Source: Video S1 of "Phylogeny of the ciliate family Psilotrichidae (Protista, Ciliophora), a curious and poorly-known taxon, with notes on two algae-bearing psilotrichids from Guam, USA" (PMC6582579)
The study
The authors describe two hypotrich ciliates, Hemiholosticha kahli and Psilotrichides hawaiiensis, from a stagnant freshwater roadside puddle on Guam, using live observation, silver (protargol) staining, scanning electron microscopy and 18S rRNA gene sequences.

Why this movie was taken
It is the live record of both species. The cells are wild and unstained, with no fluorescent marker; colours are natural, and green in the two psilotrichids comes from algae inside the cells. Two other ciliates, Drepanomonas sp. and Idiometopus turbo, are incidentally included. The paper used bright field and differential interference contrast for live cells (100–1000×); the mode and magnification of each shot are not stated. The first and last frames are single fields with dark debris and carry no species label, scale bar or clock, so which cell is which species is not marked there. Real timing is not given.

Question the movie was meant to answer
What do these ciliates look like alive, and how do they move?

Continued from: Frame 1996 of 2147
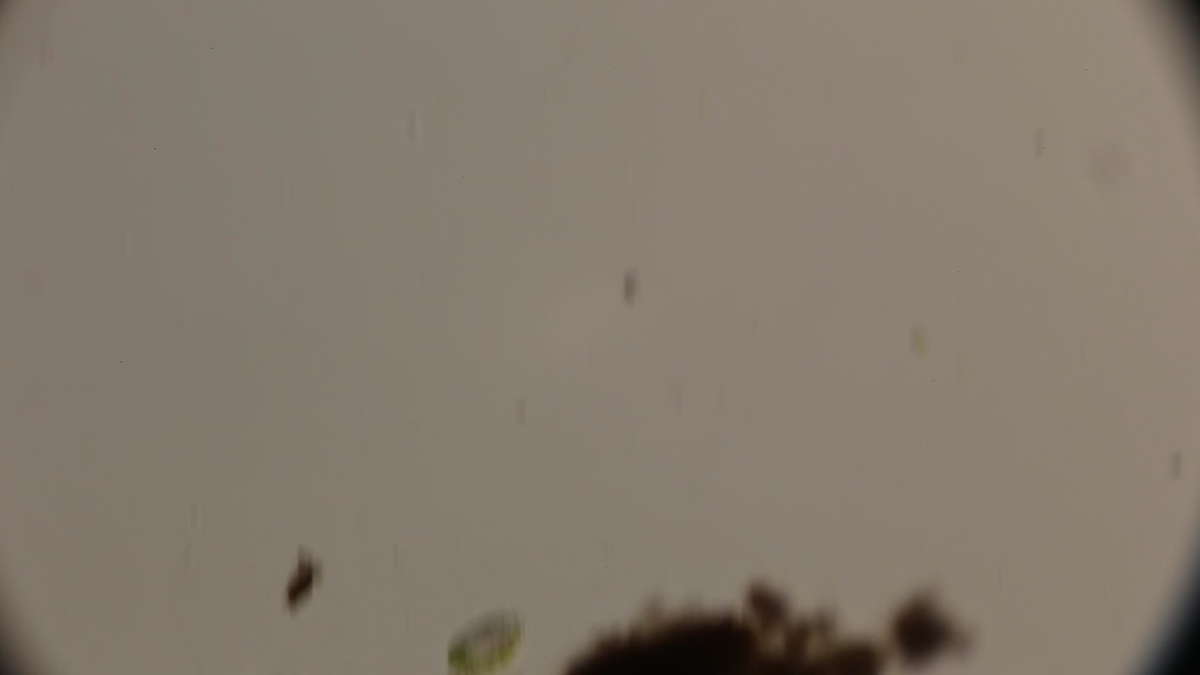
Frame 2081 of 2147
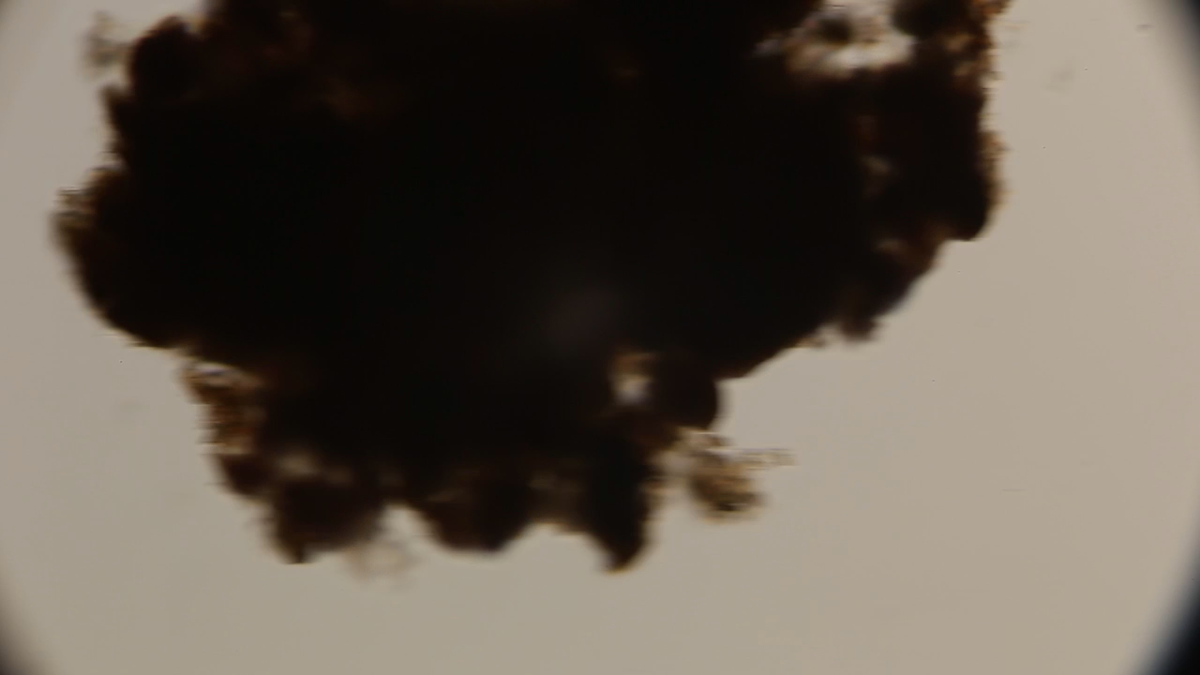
The alga-bearing ciliate from the last note is slowing and turning beside the detritus, which favours lingering over passing. Measured against the debris and a stationary particle, it moves about half a body length toward the edge, then a quarter or less in the next stretch, as its broad face gives way to a narrower profile. A second green cell lies close by along the edge. Next to it, a beaked colourless ciliate creeps about a third of a body length and changes outline, fitting the slow rotation of a rigid, twisted, metopid-like body. No cilia are resolved and no feeding is seen.

The debris outline, with its dark peg, matches the place where two green cells lingered earlier, beside two metopid-like ciliates. So this stretch of edge is occupied again or still; the movie did not watch it in between, so it cannot tell the same cells from newcomers.

The view then moves past all three cells to the other side of the same mass, the side along which two oval green cells had cruised. Now no ciliate can be recognised there. Occupation of the edge therefore varies from place to place and over time, though cells could hide within the opaque mass.

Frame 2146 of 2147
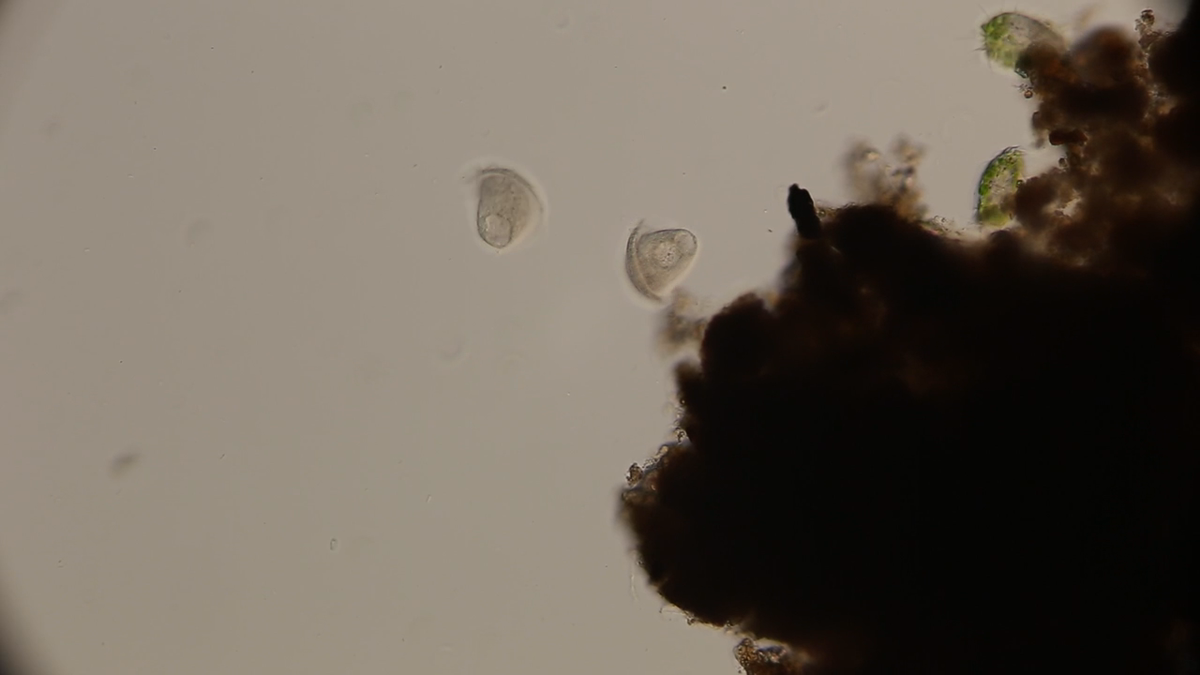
One metopid-like, colourless ciliate is still swimming strongly while its neighbours mostly turn in place. Measured against the debris, it approaches at about one body length per 11 frames, bends to run alongside, then slows to about two-thirds of that. Its fringed, domed end leads and its clear vesicle trails, again fitting the terminal contractile vacuole of metopids (PMC11857559); no emptying is seen. The weakening advance and bent course probably reflect changed ciliary thrust, but beats are unresolved.

A similar cell, probably the earlier beaked one, shifts only a quarter of a body length per stretch. It rotates, bringing a rounded internal body into clearer view, perhaps nucleus or vesicle. The swimmer nearly halves the gap between them, but they do not touch.

Two alga-bearing cells, probably the same pair as before, remain on the same shoulder of the detritus beside the dark peg. One turns from a slim profile to a wider one; the other edges outward by about a third of its length, bristles exposed. This favours lingering with active cilia, and the movie ends with feeding still unproven.

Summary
Alga-bearing hypotrich ciliates move between open water and decaying detritus, changing direction by brief back-up-and-pivot turns while a stiff, flattened body keeps its shape. From frames 1 to 301, a larger cell loops away from the debris, backs and turns, and returns, while a smaller one heads outward. From about 301 to 721, a small cell, probably the same one, makes fast, corkscrew-like runs, rolling between a broad face and a crescent, and backs away from a debris projection; two oval cells swim more slowly. From 741 to 1281, one green cell stays lodged in a notch and then emerges, another stops cruising and rolls in place, and a small cell slows, speeds up and meets a colourless ciliate, from which it then backs off. Colourless, metopid-like ciliates swim, turn and rotate nearby. From 1361 to 1721, some green cells linger while others cruise past. From 1749 to 1941 a small cell turns in open water, comes back and circles near the debris. By 2146, two green cells are again at the earlier site and one colourless cell still swims strongly. No feeding, division or exchange of algae was seen.

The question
The movie answers this partly. Alive, the green ciliates are flattened and stiff, with algae crowded around a paler interior (frames 1, 941) and bristles, probably cirri or membranelles, at the margin (1441, 2146). The small form is a curved plate whose blunt, bristled end leads and whose pointed end usually trails (516, 641). In fast swimming it shows a narrow view about every 24 frames and its heading swings about once per full roll, so its path is probably a helix (325–573). Runs are broken by short backward movements and pivots (117–129, 629–641, 1281–1289, 1777–1797), or the cells turn almost in place beside detritus (1026–1281, 1441–1626). Colourless cells, probably *Idiometopus*, look beaked and twisted and swim dome first (941, 2146); small ridged gliders are probably *Drepanomonas*. The green cells cannot be assigned securely to either psilotrichid. Ciliary beats, walking and true speeds are unresolved.

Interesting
First, green cells back up by up to about half a body length and pivot, once at a debris projection (629), once against another ciliate (1281) and also in open water (117, 1777). In *Paramecium* such avoiding reactions, spontaneous or set off by contact, depend on calcium-driven ciliary reversal (PMC10206458). I am confident of the movements, not of the mechanism. High-speed video with a controlled touch, and calcium-free medium, would test it.

Second, one stretch of debris edge, marked by a dark peg, holds two green and two metopid-like cells at 941 and again at 2146; the outline shows it is the same site. Either cells stay or return, or the site attracts new ones, perhaps to browse bacteria or shelter. I am sure of the site, not of the individuals or the cause. Continuous tracking, with fluorescent bacteria and clean debris as a control, would test this.

Third, alga-bearing cells share the edge with metopid-like ciliates (941, 2146), whose relatives elsewhere are mostly anaerobic (PMC11378729), and purplish grains lie by other debris (273). The detritus may hold steep oxygen gradients that algal photosynthesis modifies. The coexistence is clear; the rest is a guess. Oxygen microsensors in light and dark would test it.

